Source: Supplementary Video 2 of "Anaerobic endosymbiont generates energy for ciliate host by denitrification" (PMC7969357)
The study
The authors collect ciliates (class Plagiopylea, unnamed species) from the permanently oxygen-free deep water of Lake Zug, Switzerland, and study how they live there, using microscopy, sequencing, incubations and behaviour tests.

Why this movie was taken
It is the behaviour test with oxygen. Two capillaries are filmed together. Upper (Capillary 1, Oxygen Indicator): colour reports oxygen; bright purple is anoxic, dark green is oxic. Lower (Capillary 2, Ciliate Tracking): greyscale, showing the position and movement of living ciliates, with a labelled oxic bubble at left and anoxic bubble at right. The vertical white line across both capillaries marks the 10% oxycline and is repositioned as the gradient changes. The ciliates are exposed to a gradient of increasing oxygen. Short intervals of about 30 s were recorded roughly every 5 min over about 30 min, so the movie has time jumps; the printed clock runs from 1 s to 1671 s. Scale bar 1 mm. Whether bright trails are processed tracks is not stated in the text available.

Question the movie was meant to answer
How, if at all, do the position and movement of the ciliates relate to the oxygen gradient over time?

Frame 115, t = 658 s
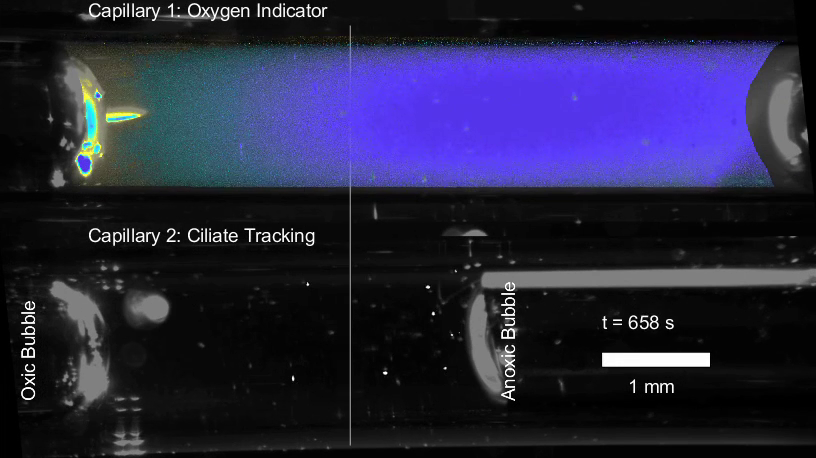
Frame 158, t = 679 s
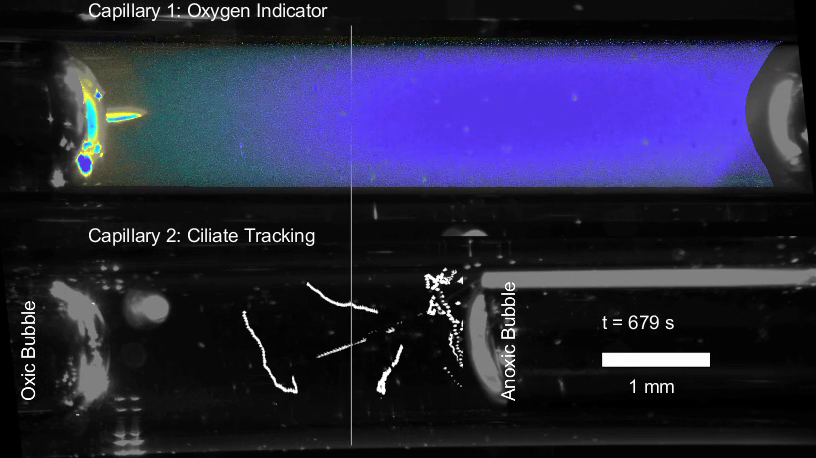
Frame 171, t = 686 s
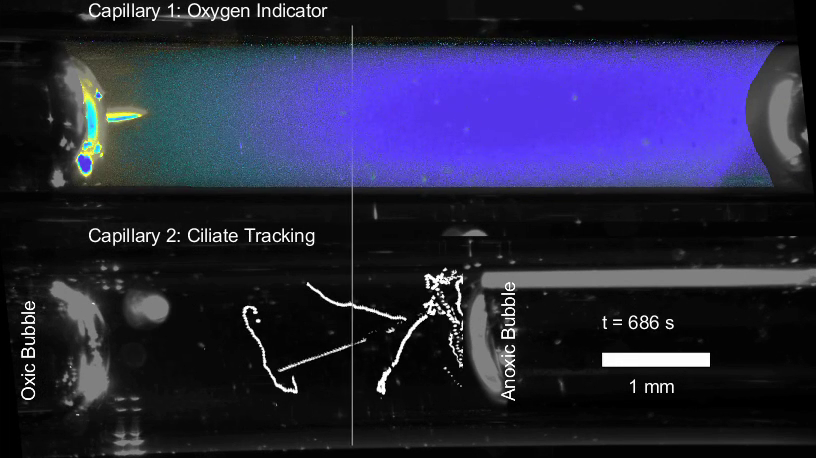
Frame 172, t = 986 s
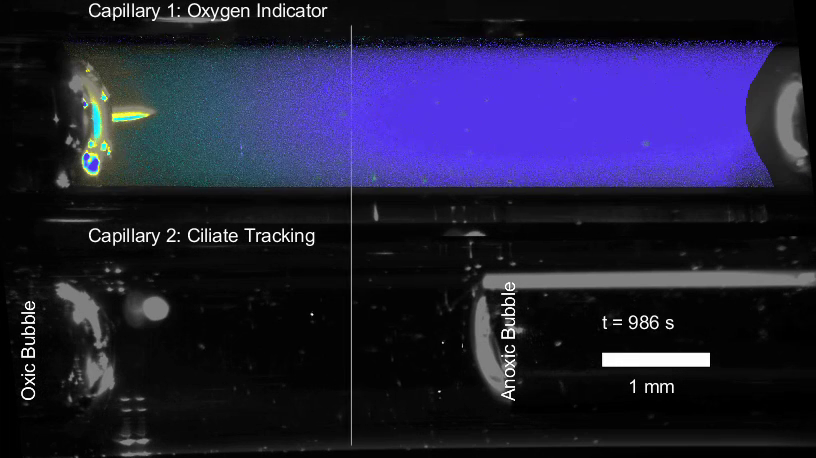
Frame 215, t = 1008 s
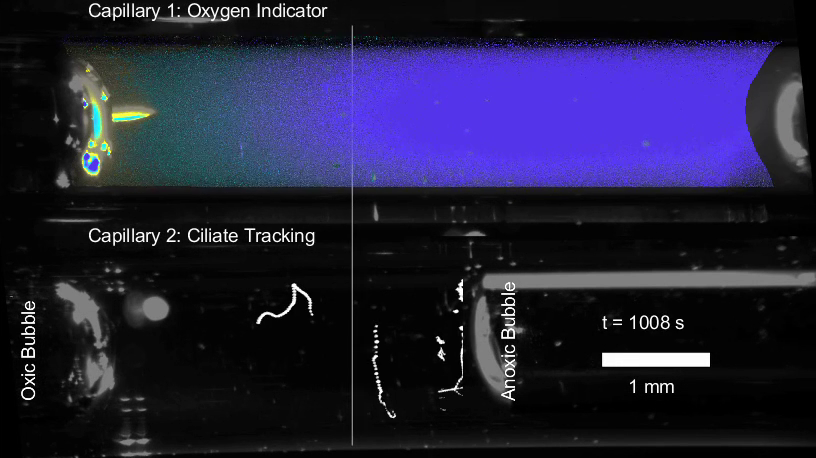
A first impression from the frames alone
Crossing the 10% line triggers no consistent turn. Seen: one straggler returns over the line at about 672 s along a gently curved path without obvious change of pace; a faint swimmer leaves the refuge at about 674 s and runs straight to about 0.7 mm beyond the line; another stray swims inward for almost 20 s after a turn near the side wall. Established: an avoiding reaction in Paramecium is a brief reversal and turn. Inference: 10% may not be the behavioural threshold, the response may adapt or lag, or cells may sense change over time rather than absolute oxygen. Oxygen at the cells is not measured.

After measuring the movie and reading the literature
One ciliate swam straight into oxygenated water
In one test of oxygen-avoiding lake ciliates, a single cell was seen to cross the drawn 10% oxygen line outward without turning (1 of 1), which is too few to say whether the line, or oxygen at all, triggers turns.

These ciliates live in oxygen-free lake water and gather away from oxygen. The first reader noticed cells near or beyond the drawn 10% oxygen line that did not turn there, and asked whether 10% is the behavioural threshold.

The test that could decide this cannot be run here: oxygen was not measured beside the cells, no oxygen step was given, and outward crossings are too rare. In the window there is one outward crossing, without a turn, and one inward crossing. The inward one is no test, because a cell leaving oxygen has no reason to make an avoiding turn.

The tracks themselves are real; trail pixels advance frame by frame and static specks do not move. One cell returns inward at 672 s, bending by no more than 12 degrees and speeding up slightly. A faint swimmer, already visible 0.4 mm inside the line at frame 134, crosses outward at about 674 s and runs straight at 53-60 um/s to 0.65 mm beyond. If it is another organism, which its thin track allows, no outward crossing by the study ciliate remains. The third cell swims away from the side wall for about 20 s, but towards more oxygen, and finally hooks back. It never crosses the line, nor does the similar stray in the next recording. Such strays may have been overtaken, since the line moved 0.45 mm between recordings.

I then counted sharp turns over the whole movie. Near the line, outward-heading steps turned more often than inward-heading ones (41% against 7%; 29-38% against 2-7%). That leans towards ordinary biased turning. But only two or three of ten or eleven tracks contain such a turn, resampling by track includes no difference, and a line drawn 0.3 mm further in does as well. Strays beyond the line first seemed not to turn (0 of 57 steps); with the wall band included they turned in 3 of 76-77 steps, and by track they do not differ from cells near the line.

The line is a weak reference. It comes from a separate capillary about 4 mm away, with a longer liquid column and a curved, tilted colour front.

The paper plots the same recordings as position densities, where the strays form a small hump at 600 s; I found no turn analysis, and the passages read do not call 10% a threshold. Stochastic oxygen navigation is known in choanoflagellates, adapting avoiding reactions in Paramecium. Seen: one straight outward crossing. Untested: threshold, lag, adaptation and mechanism.

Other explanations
A. Adaptation, impairment or lost steering in strays (about 10%). For: 0 of 57 outward-heading steps in 3 tracks turned sharply 0.5-1.2 mm beyond the line. Against: with the side-wall band included, 3 of 76-77 such steps turned, in 1 of 3 tracks, and 12-13 of 127-128 steps of any heading did; speeds are normal and one stray hooks back. So the strays do still turn.
B. Sensing of change over time, or lag (about 10%). For: known for other stimuli in Paramecium. Against: no oxygen step in this movie; untested.
C. The faint swimmer is another or out-of-focus organism (about 10%). For: thin, intermittent, almost perfectly straight; cells were enriched on a 5 um filter. Against: speed matches the others; not drift. If true, the count of outward crossings by the study ciliate is 0.
D. Artefact of the trail overlay: rejected for these tracks, which advance frame by frame; still a concern in the crowded first recording.

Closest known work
Nearest: PMC7969357 (source, opened in parts): same recordings as position density, strays visible; no turns. Left as new: one described outward crossing and the turn counts, which are inconclusive.
PMC5122458 (opened in parts): choanoflagellate colonies, stochastic reorientation and logarithmic oxygen sensing from tracks; other organism, positive aerotaxis.
PMC8208649 (opened in parts): Paramecium avoiding reactions as trial and error, with adaptation; other stimuli.
PMC13037464 (opened in parts): same ciliates in Lake Zug, typically absent above 10 umol/l oxygen; capillary test for sulfide, no turning data in the passages read.
PMC11040103 (opened in parts): Tetrahymena swims straighter at LOW oxygen; opposite condition.

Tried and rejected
Drift or flow (none). Overlay artefact for the three tracks. A turn excess tied to the 10% line: bootstrap includes zero, also away from walls, and it is not centred on the line (line-shift test). A turn deficit beyond the line: first seen as 0 of 57 steps, but 3 of 76-77 once the wall band is included, Fisher p = 1.0 by track. Line jitter: 2-3 px in the window, up to about 20 px in the first recording. Sensitivity of the turn measure: it flags the visible wall turn at frame 119 and hook at frame 160. Second movie as control: no gradient.

